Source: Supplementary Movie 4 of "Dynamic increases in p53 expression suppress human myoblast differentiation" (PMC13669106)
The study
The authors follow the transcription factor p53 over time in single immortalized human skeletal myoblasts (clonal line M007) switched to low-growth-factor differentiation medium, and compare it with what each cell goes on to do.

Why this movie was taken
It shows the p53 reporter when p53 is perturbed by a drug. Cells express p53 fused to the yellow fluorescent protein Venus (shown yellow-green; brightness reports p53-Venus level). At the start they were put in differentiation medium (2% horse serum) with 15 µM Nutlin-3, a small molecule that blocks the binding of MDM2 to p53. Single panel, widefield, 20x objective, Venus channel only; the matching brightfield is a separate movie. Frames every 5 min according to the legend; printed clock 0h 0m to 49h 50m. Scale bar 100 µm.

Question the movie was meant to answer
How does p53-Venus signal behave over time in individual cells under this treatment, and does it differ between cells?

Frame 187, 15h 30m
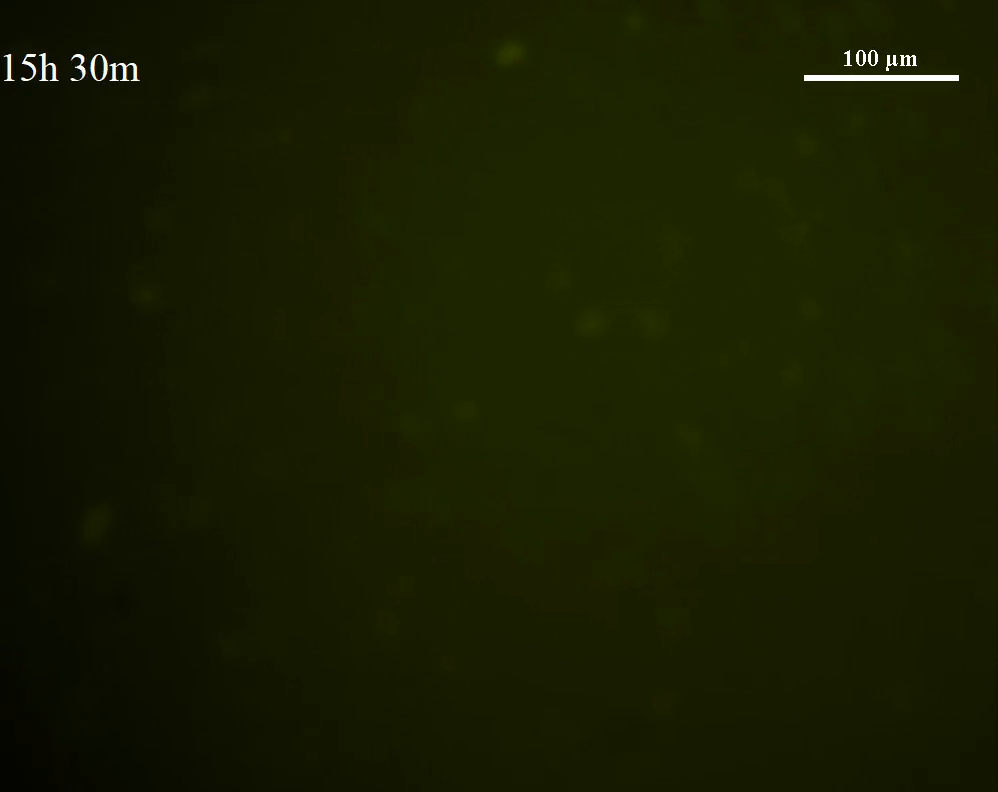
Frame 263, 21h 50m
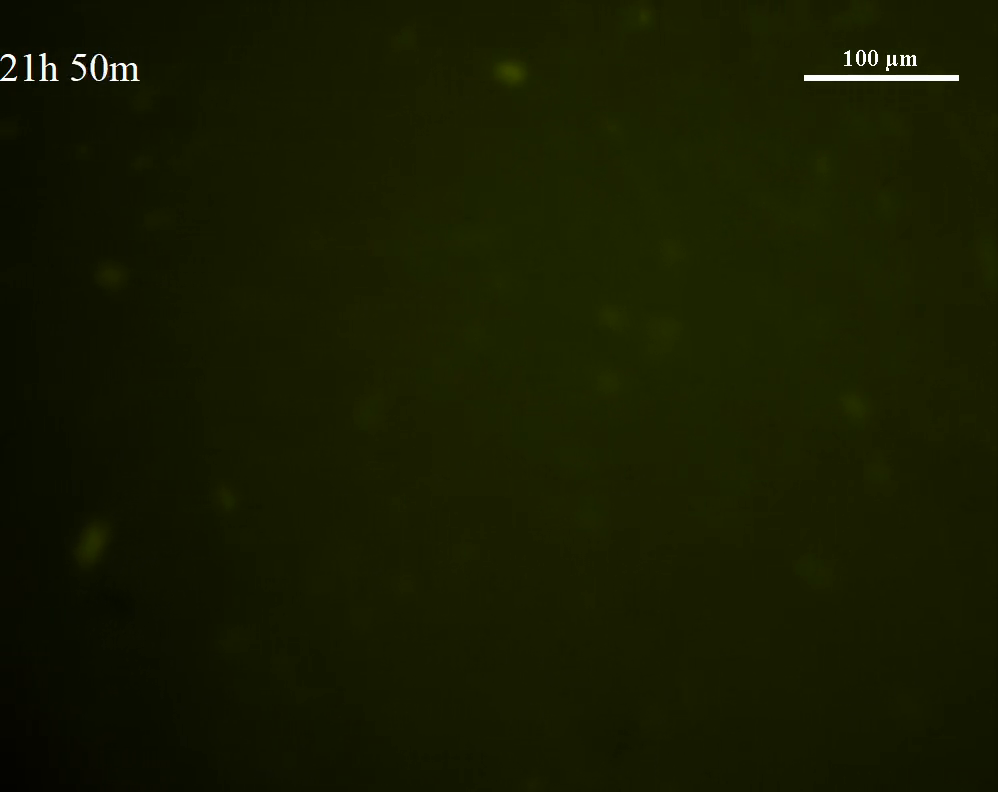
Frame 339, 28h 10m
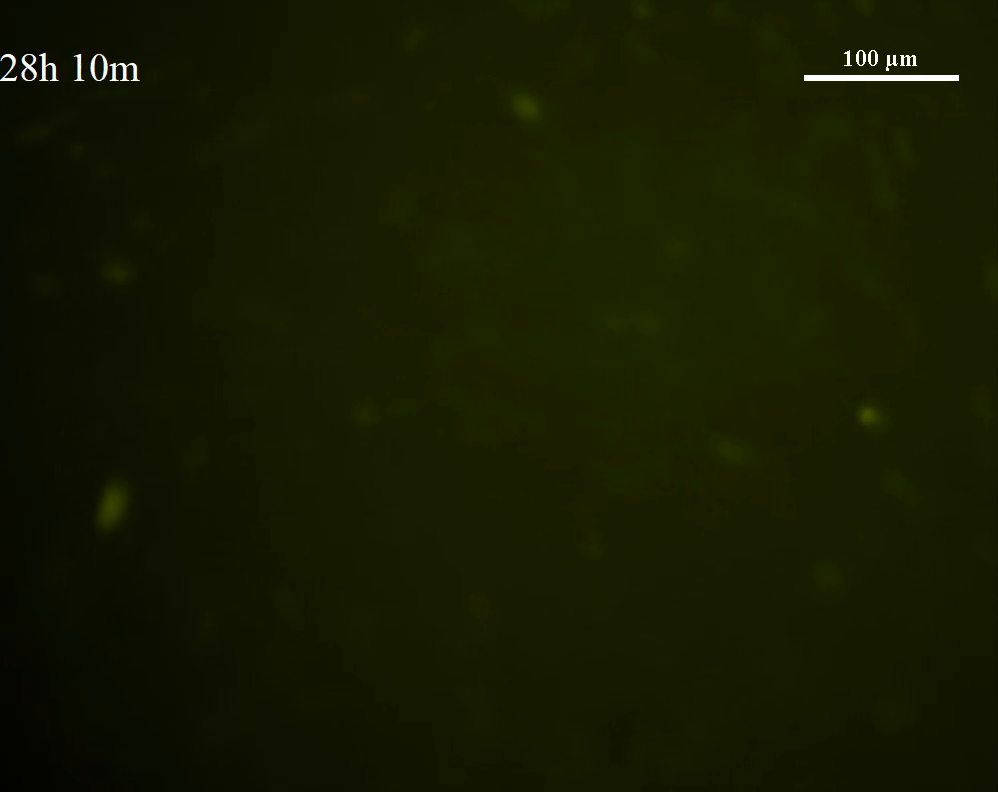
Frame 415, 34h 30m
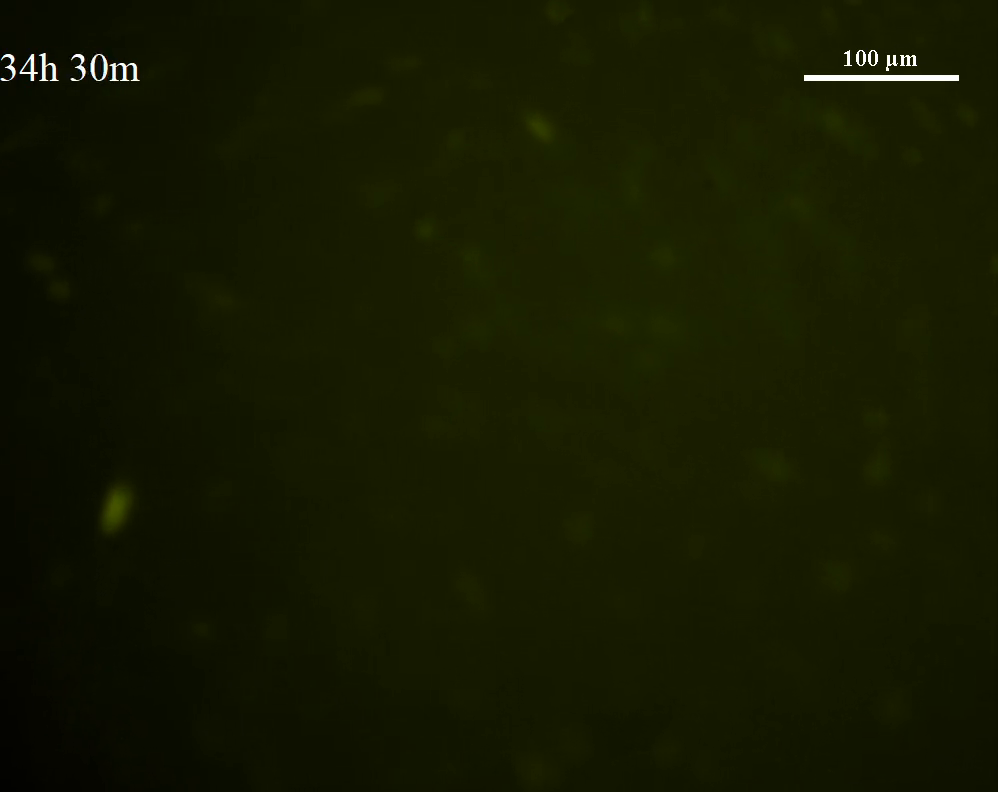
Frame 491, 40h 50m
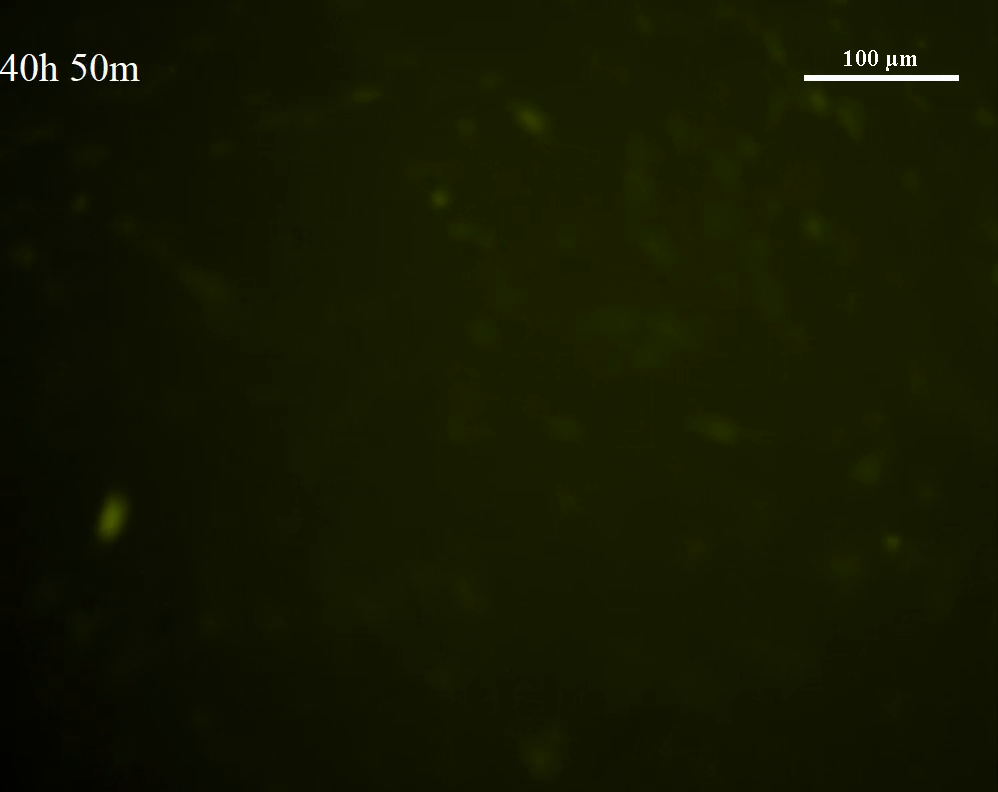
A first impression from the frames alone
A myoblast accumulates p53-Venus for about a day, plateaus, collapses within one five-minute frame, then loses its signal in a separate later step. Seen: the cell emerges at about 12-13 h, climbs to about 37 h and holds level to 41h 30m. By 41h 35m it is compact and displaced about 20 µm, with peak brightness more than doubled but total signal up only about 15%. About half the signal is lost between 43h 5m and 43h 15m. No visible increase in p53-Venus immediately precedes the collapse. Known: Nutlin-3 more often gives arrest than death in non-transformed cells, and mouse primary myoblasts did not show more apoptosis with it (PMC5918193). Inference: apoptotic contraction followed by membrane failure, after long exposure to high p53. Duration of exposure, not a final rise, might matter, but one bright cell cannot show causation. Detachment or phototoxicity remain possible.

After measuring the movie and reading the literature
Bright p53 myoblast shrinks, then leaks: ordinary death
The brightest p53-reporter muscle precursor cell shrinks suddenly and about 1.5 hours later loses half its glow, a sequence seen in full in 2 of 5 cells examined in this film and already described for dying myoblasts; whether p53 causes it is untested.

What cannot be tested comes first. This cell has no caspase signal, no membrane dye and no matching brightfield, so death is inferred and any role for p53 is open. Movie 3 does not register to Movie 4, although the same method locks Movie 2 onto Movie 1.

The event itself is real. The brightest cell in Movie 4 gains p53-Venus from about 12 h to 37 h, then drifts down by about a tenth. Between 41h 30m and 41h 35m it shrinks to about a third of its projected area, triples its peak and moves 22 µm. Total light rises only 11-23% depending on the measuring circle, so most of the brightening is the same protein packed into a rounder body. Ninety minutes later, between 43h 0m and 43h 15m, it swells to a pale sphere and loses about half its light.

Five cells or spots with large jumps were examined; both steps appear in 2 of 5. Cell A compacts at about 27.6 h, keeps its light for 3 h 35 min, then loses 60% in one frame; its gain on compaction, 25-61%, is larger than packing alone would predict. Dim cell B compacts without a second step by 25.6 h. Spots C and D have no clear predecessor and later lose signal.

In the no-drug pair, 2 of 2 cells with compact Venus spots sit on dark-ringed rounded cells. This ties the compact look to rounding; it does not show death. Together with permanent loss of signal, contraction followed by membrane failure is the best reading.

Evidence on p53 is mixed. Two of the three brightest cells at 27 h collapsed; the third survived to the end. One dim cell also compacted. Crude counts of rounded objects, one field per condition, were higher with Nutlin at f370 and f430 (32 and 25 against 18 and 19), equal at the end (35 against 33), and lower before f300. These numbers cannot decide. In mouse primary myoblasts Nutlin-3 did not appear to raise apoptosis.

The source text reports the rise of p53, scores cells as fused or unfused, and describes the dose as one that does not induce death; I found no mention of collapse, but the main figure images could not be opened. The sequence is familiar: live imaging of C2 myoblasts in differentiation medium described condensation, blebbing, fluorescence loss and lysis. One practical inference remains: a rounding cell can triple its peak reporter intensity with little change in total, so intensity traces need such cells removed. Interest is low.

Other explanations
These are not all exclusive; probabilities refer to this cell.
1. Long high p53 contributes to the death (0.2). For: 2 of 3 brightest cells collapse; mid-movie rounded counts higher with Nutlin. Against: bright survivor, dim cell B, no rise before collapse, no excess at the end. Bright cells are also easier to see collapse.
2. Serum-withdrawal death independent of p53 (0.5). For: extensive death of C2 myoblasts in differentiation medium; p53 reported dispensable for it. Against: not tested in this line; paper gives no death count.
3. Primary necrosis, or detachment then lysis (0.2). For: 22 µm jump and rounding. Against: light is kept for 1.5 h (target) and 3.6 h (A) before loss.
4. Phototoxicity as contributor (0.2). Excitation every 5 min; no unilluminated control.
5. Mitotic rounding (0.03). Two lobes at f501 and f519, but no two daughters and signal lost for good.
6. Focus or splice artefact (0.03). Frame differences ordinary at both steps. A cell-specific height change may add to the brightness gain.

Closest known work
Nearest opened: PMC3712004 (passages), live imaging of EGFP C2 myoblasts in differentiation medium. Same: death is 'preceded by condensation, blebbing, and loss of EGFP fluorescence' and ends in lysis; over 60% died in 36 h. Differs: mouse line, EGFP not p53-Venus, 15 min frames, no Nutlin. Left as new: only that 2 human p53-Venus cells in Nutlin-3 show the two steps 1.5 and 3.6 h apart at 5 min resolution.
PMC5918193 (opened, passages): Nutlin-3 does not seem to increase apoptosis in primary mouse myoblasts; cites p53 as not needed for serum-deprivation apoptosis. Differs: mouse, population assay.
PMC8720079 (search abstract only): membrane permeabilization in apoptosis-driven secondary necrosis; same kind of second step in L929 cells.
PMC5556027 (search abstract only): model in which timing of p53 activation decides death under chemotherapy; bears only on the exposure idea.

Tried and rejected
Matching the cell to Movie 3: a weak peak at offset (150,26) failed on overlay; another weak peak near (398,28) recurs across time lags but stays at z about 5, the level of mismatched pairs, and was not overlaid. Flips, rotations and scales failed. Stage jitter gave no usable signal. Splice or focus jump rejected. Level-predicts-death: could not be tested with so few bright cells. My first version counted three Movie 2 spots; two are the same cell in successive tracks, so the count is 2. It also gave the second step 5 min too early and left out the mid-movie rounded counts; both corrected here. Checks returned nothing and a check failed.

